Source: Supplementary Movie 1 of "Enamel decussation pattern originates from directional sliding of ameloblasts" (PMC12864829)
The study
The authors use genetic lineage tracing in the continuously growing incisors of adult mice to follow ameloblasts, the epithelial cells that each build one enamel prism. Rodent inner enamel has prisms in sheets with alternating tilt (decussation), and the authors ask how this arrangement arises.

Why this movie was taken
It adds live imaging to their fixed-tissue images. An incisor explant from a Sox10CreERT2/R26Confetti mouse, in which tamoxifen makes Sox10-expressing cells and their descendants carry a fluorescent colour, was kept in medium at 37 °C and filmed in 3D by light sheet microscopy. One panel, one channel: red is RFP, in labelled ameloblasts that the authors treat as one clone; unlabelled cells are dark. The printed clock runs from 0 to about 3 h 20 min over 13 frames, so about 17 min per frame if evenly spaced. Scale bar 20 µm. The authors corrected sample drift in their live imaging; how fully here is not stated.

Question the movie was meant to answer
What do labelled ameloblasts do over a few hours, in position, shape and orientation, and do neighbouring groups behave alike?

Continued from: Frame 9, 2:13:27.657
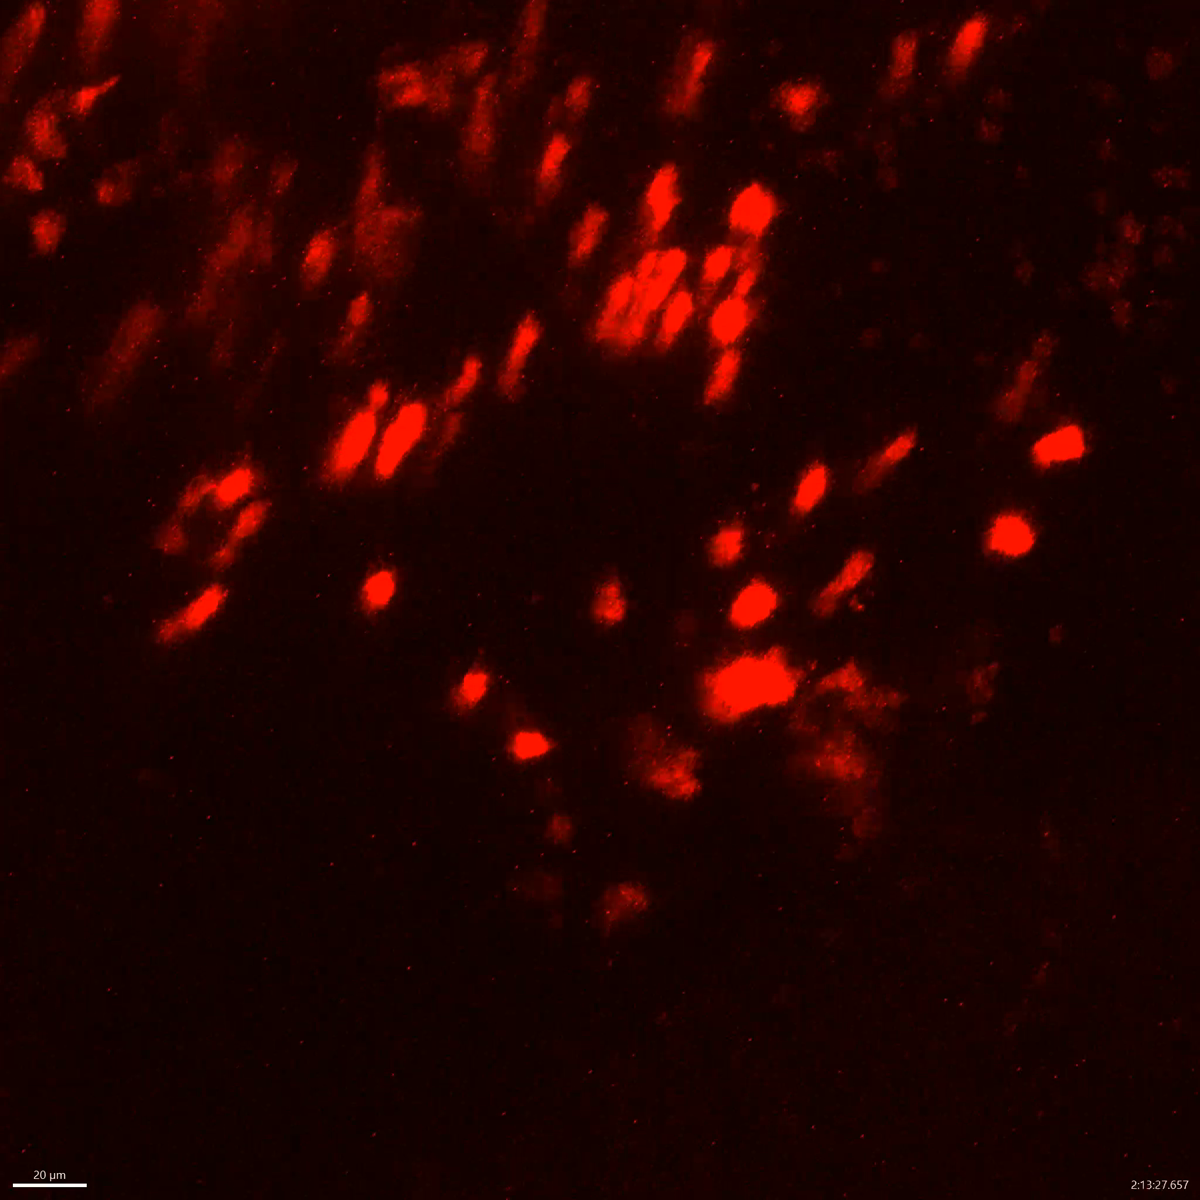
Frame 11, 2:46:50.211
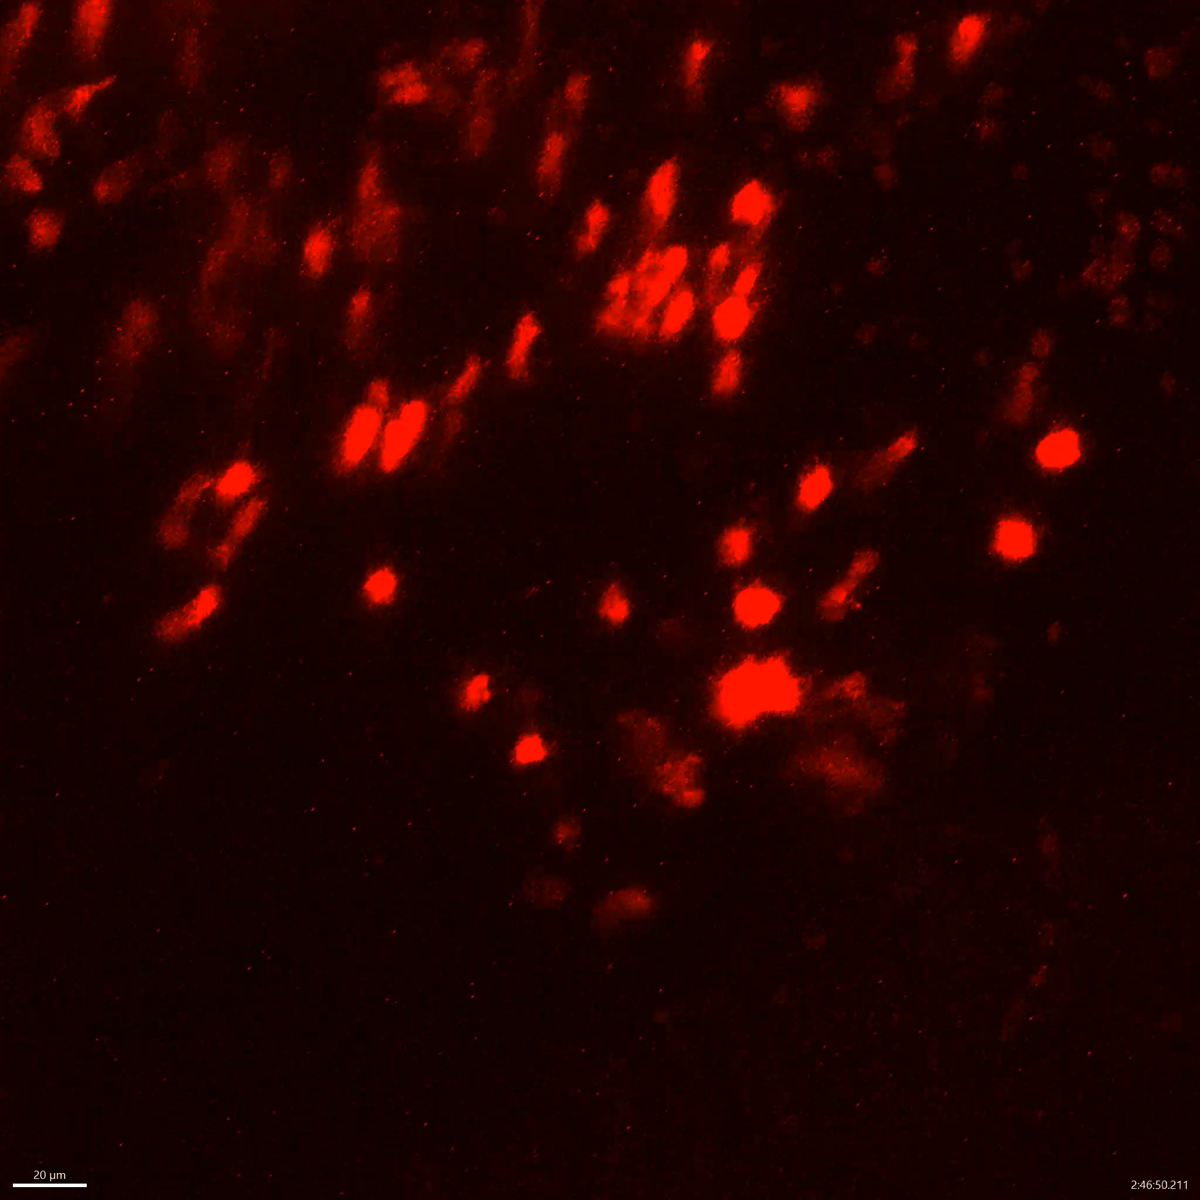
The ameloblasts are now nearing the end of their shape change: the most affected lower cells approach a rounded form, while upper cells still shorten more slowly. The compact cell at the far right becomes nearly round, about 12 µm across, and its already round neighbour hardly changes, suggesting a plateau. An oval cell above the large lower cluster rounds too, supporting contraction or loss of polarity over tilting alone there.

Many upper cells stay elongated, so their neighbours or remaining anchorage may still hold them. Several stand slightly steeper, and one near the top loses its dim tail, so its shortening could be retraction, tilting or signal loss. Dimming within the brightest bundle is equally ambiguous.

Most cells shift only about 1–2 µm, but the two groups keep parting: upper bundles continue forward by about 1–1.5 µm, while the lower cluster moves back and sideways by about 2–3 µm. Because the already round far-right cell also moves back about 1 µm without changing shape, this is at least partly real displacement and not just rounding. It looks like the tissue stretching or relaxing unevenly across the unlabelled zone; opposed active movement of the two groups cannot be excluded, but alternating rows are not seen sliding. Progressive rounding remains most consistent with culture stress, though this movie carries no viability marker.

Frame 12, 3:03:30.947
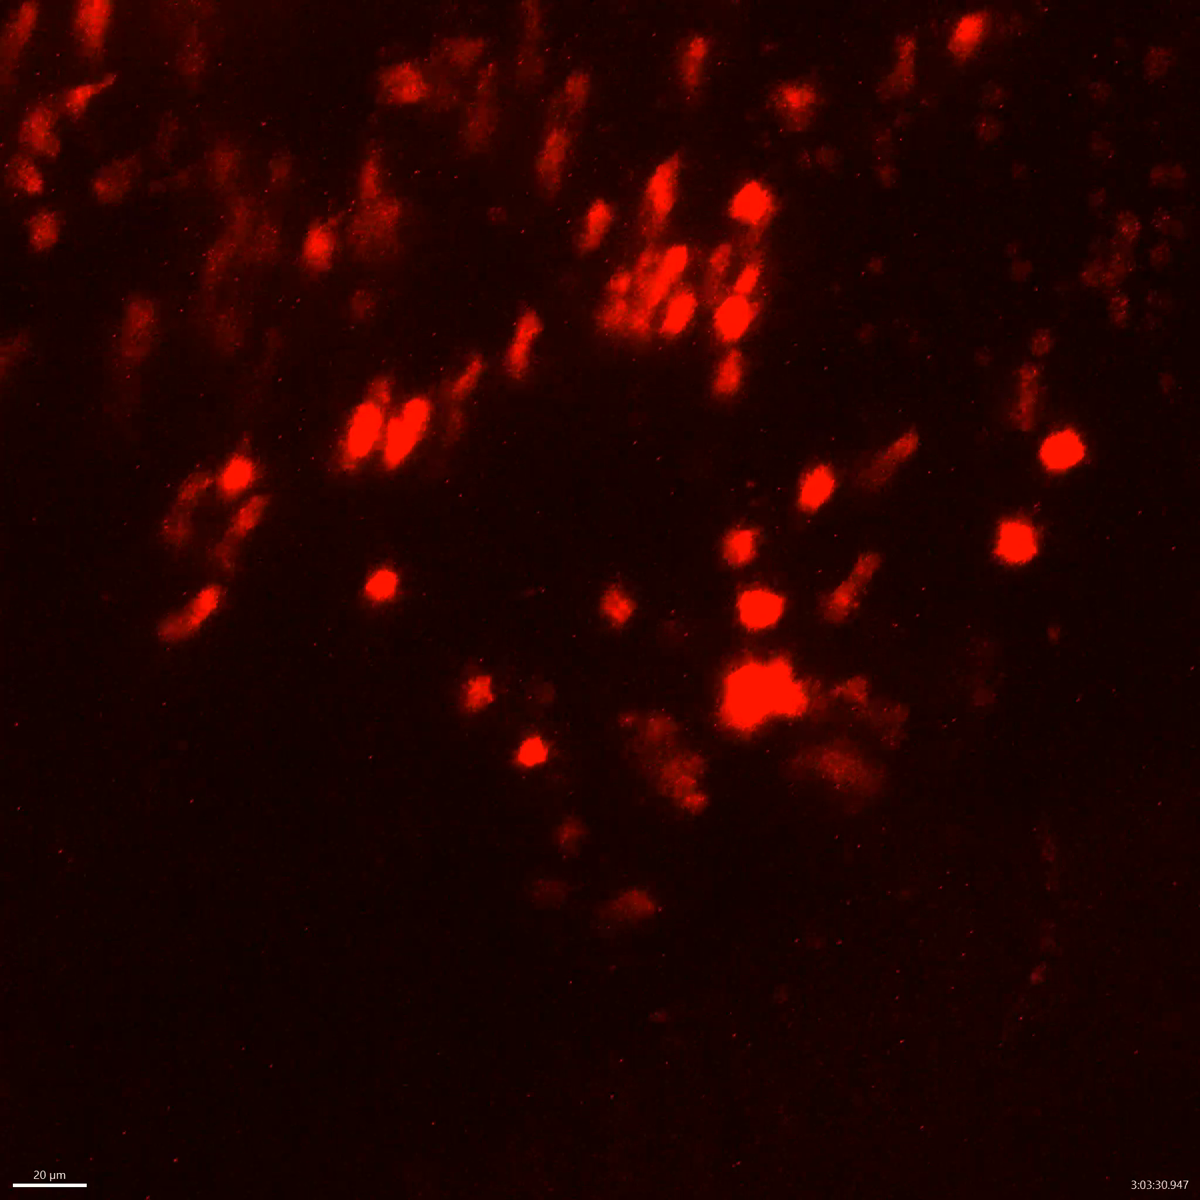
The labelled ameloblasts have nearly reached a plateau: shape change has almost stopped and most cells shift only about 1 µm or less. The round cells at the far right keep their size, and the paired upper-left cells stay elongated and close together. Whatever drove the shortening therefore seems largely spent where cells have rounded, while remaining neighbours or anchorage probably still hold the elongated ones.

The exception is one slender upper cell that loses more than half of its RFP signal within 17 min, leaving a faint round remnant, while a labelled cell nearby stays bright. Such selective loss could mean membrane rupture and leakage of RFP, which would fit culture stress, but the cell may instead have moved out of the imaged depth.

The upper cells edge forward by about 0.5 µm and the large lower cluster goes back and sideways by 1–2 µm, continuing the separation of the two groups at a slower pace. Over one interval this is close to the limit of residual drift and tissue relaxation, and it still does not show alternating rows sliding.

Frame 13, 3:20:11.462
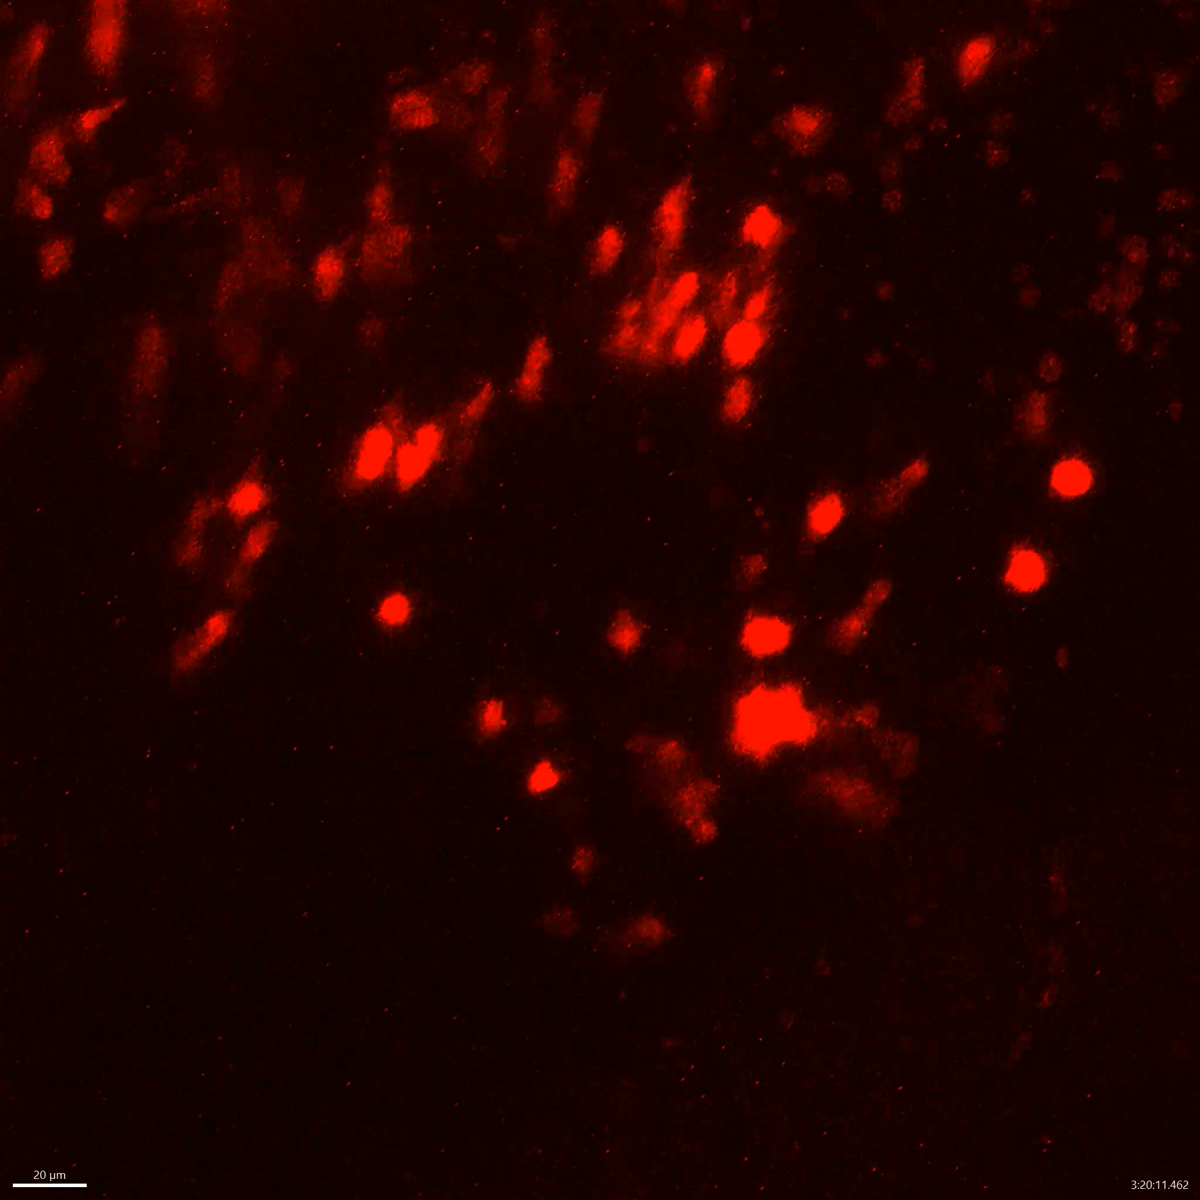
The labelled ameloblasts remain at their plateau and barely rearrange. Rods, rounded cells and the faint compact cells at the upper right all shift about 7–8 µm in nearly the same direction, so this is almost certainly movement of the whole explant or imperfect drift correction, not migration. It differs from the first intervals, when some tissue lagged behind. Once the shared shift is discounted, remaining differences are mostly 1 µm or less, too small to interpret.

One rounded cell a little above the large lower cluster loses about 70% of its RFP signal, while the bright round cell between it and the cluster is unchanged. This is the second selective loss in two intervals. Rupture with RFP leakage would fit culture stress, but the explant may also have shifted in depth.

Over 3 h 20 min, many ameloblasts shorten or round up, to differing degrees in neighbouring groups. From about 1:40 the upper bundles and the lower-right cells also part slowly across the unlabelled zone, but no alternating rows slide past one another. The cells' health is uncertain, and enamel-forming movement is slow, so this movie cannot rule out sliding over days.

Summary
Ameloblasts are tall, polarised epithelial cells held side by side by junctions. Each lays enamel matrix from its Tomes' process while retreating, so its path becomes a prism. At 0:00 the RFP-labelled cells are slender rods leaning much the same way, some bundled and others among unlabelled neighbours. By 0:33 most have moved together by roughly 10 µm, some tissue lagging, which fits explant relaxation better than secretion-paced movement.

From about 0:33 to 2:47 the main change is shortening: one end stays nearly in place while the other draws in. Lower cells change first, and upper cells follow from about 1:40. Many lower rods of about 30 µm end as round profiles 9–12 µm across, while several upper cells stay elongated but stand steeper. Contraction with loss of columnar shape is likeliest where cells widen; tilting toward the viewer could explain others. From about 1:40 to 3:04 the upper bundles and the lower-right cells also part: the upper leading ends go forward about 4 µm, the lower-right cells back about 2–5 µm and sideways 2–6 µm. Change plateaus by about 3:04. At 3:20 the whole field shifts together.

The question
The movie answers this partly. Labelled ameloblasts first shift together (0:00 and 0:33), then shorten or round (1:40 and 2:47). Orientation also changes: several upper cells steepen by about 10–20° by 2:47, whereas one lower cell leans further over from the start. Neighbouring groups therefore move alike at first but differ in timing and extent of shape change, and finally drift in opposite directions across an unlabelled zone. The authors' caption reads this movie as groups migrating in opposite directions away from a split. The separation is visible, but it involves two whole groups, not alternating rows sliding past one another, and uneven tissue relaxation could cause it as well as migration.

The movie cannot separate true shortening from tilt in every cell, because the third dimension is not readable here. Possible culture stress, residual drift and a recording of only 3 h 20 min also prevent it from ruling slower sliding in or out.

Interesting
First, shortening is one-sided. The retracting end may lose anchorage before the other, but I cannot tell which end is apical. Confidence is high for the asymmetry on screen, low for the cause. Apical and junction markers, 3D length and volume measurements, and myosin inhibition would test it.

Second, lower cells round before upper bundles. Local tension, secretory stage or dissection damage could explain this; being isolated among unlabelled cells does not mean lacking neighbours. In the paper's other explant movie, from the cervical loop, elongated cells stay elongated over 5 h 45 min, so live imaging does not by itself round every cell, though region and cell type differ. Confidence is high for the timing, low for the cause. A membrane label across all cells, with stage markers and varied dissection, would help.

Third, two cells abruptly lose more than half of their RFP after 2:47, while faint compact profiles at the upper right, already present at 0:00, brighten steadily as many rods dim. Bleaching alone cannot make some cells brighter, so tissue slowly moving through depth is likely to contribute; membrane rupture could explain the abrupt losses. The compact profiles may be stratum intermedium cells or fragments. Confidence is low. A viability dye, a caspase reporter, a stratum intermedium marker and deeper stacks would distinguish these.

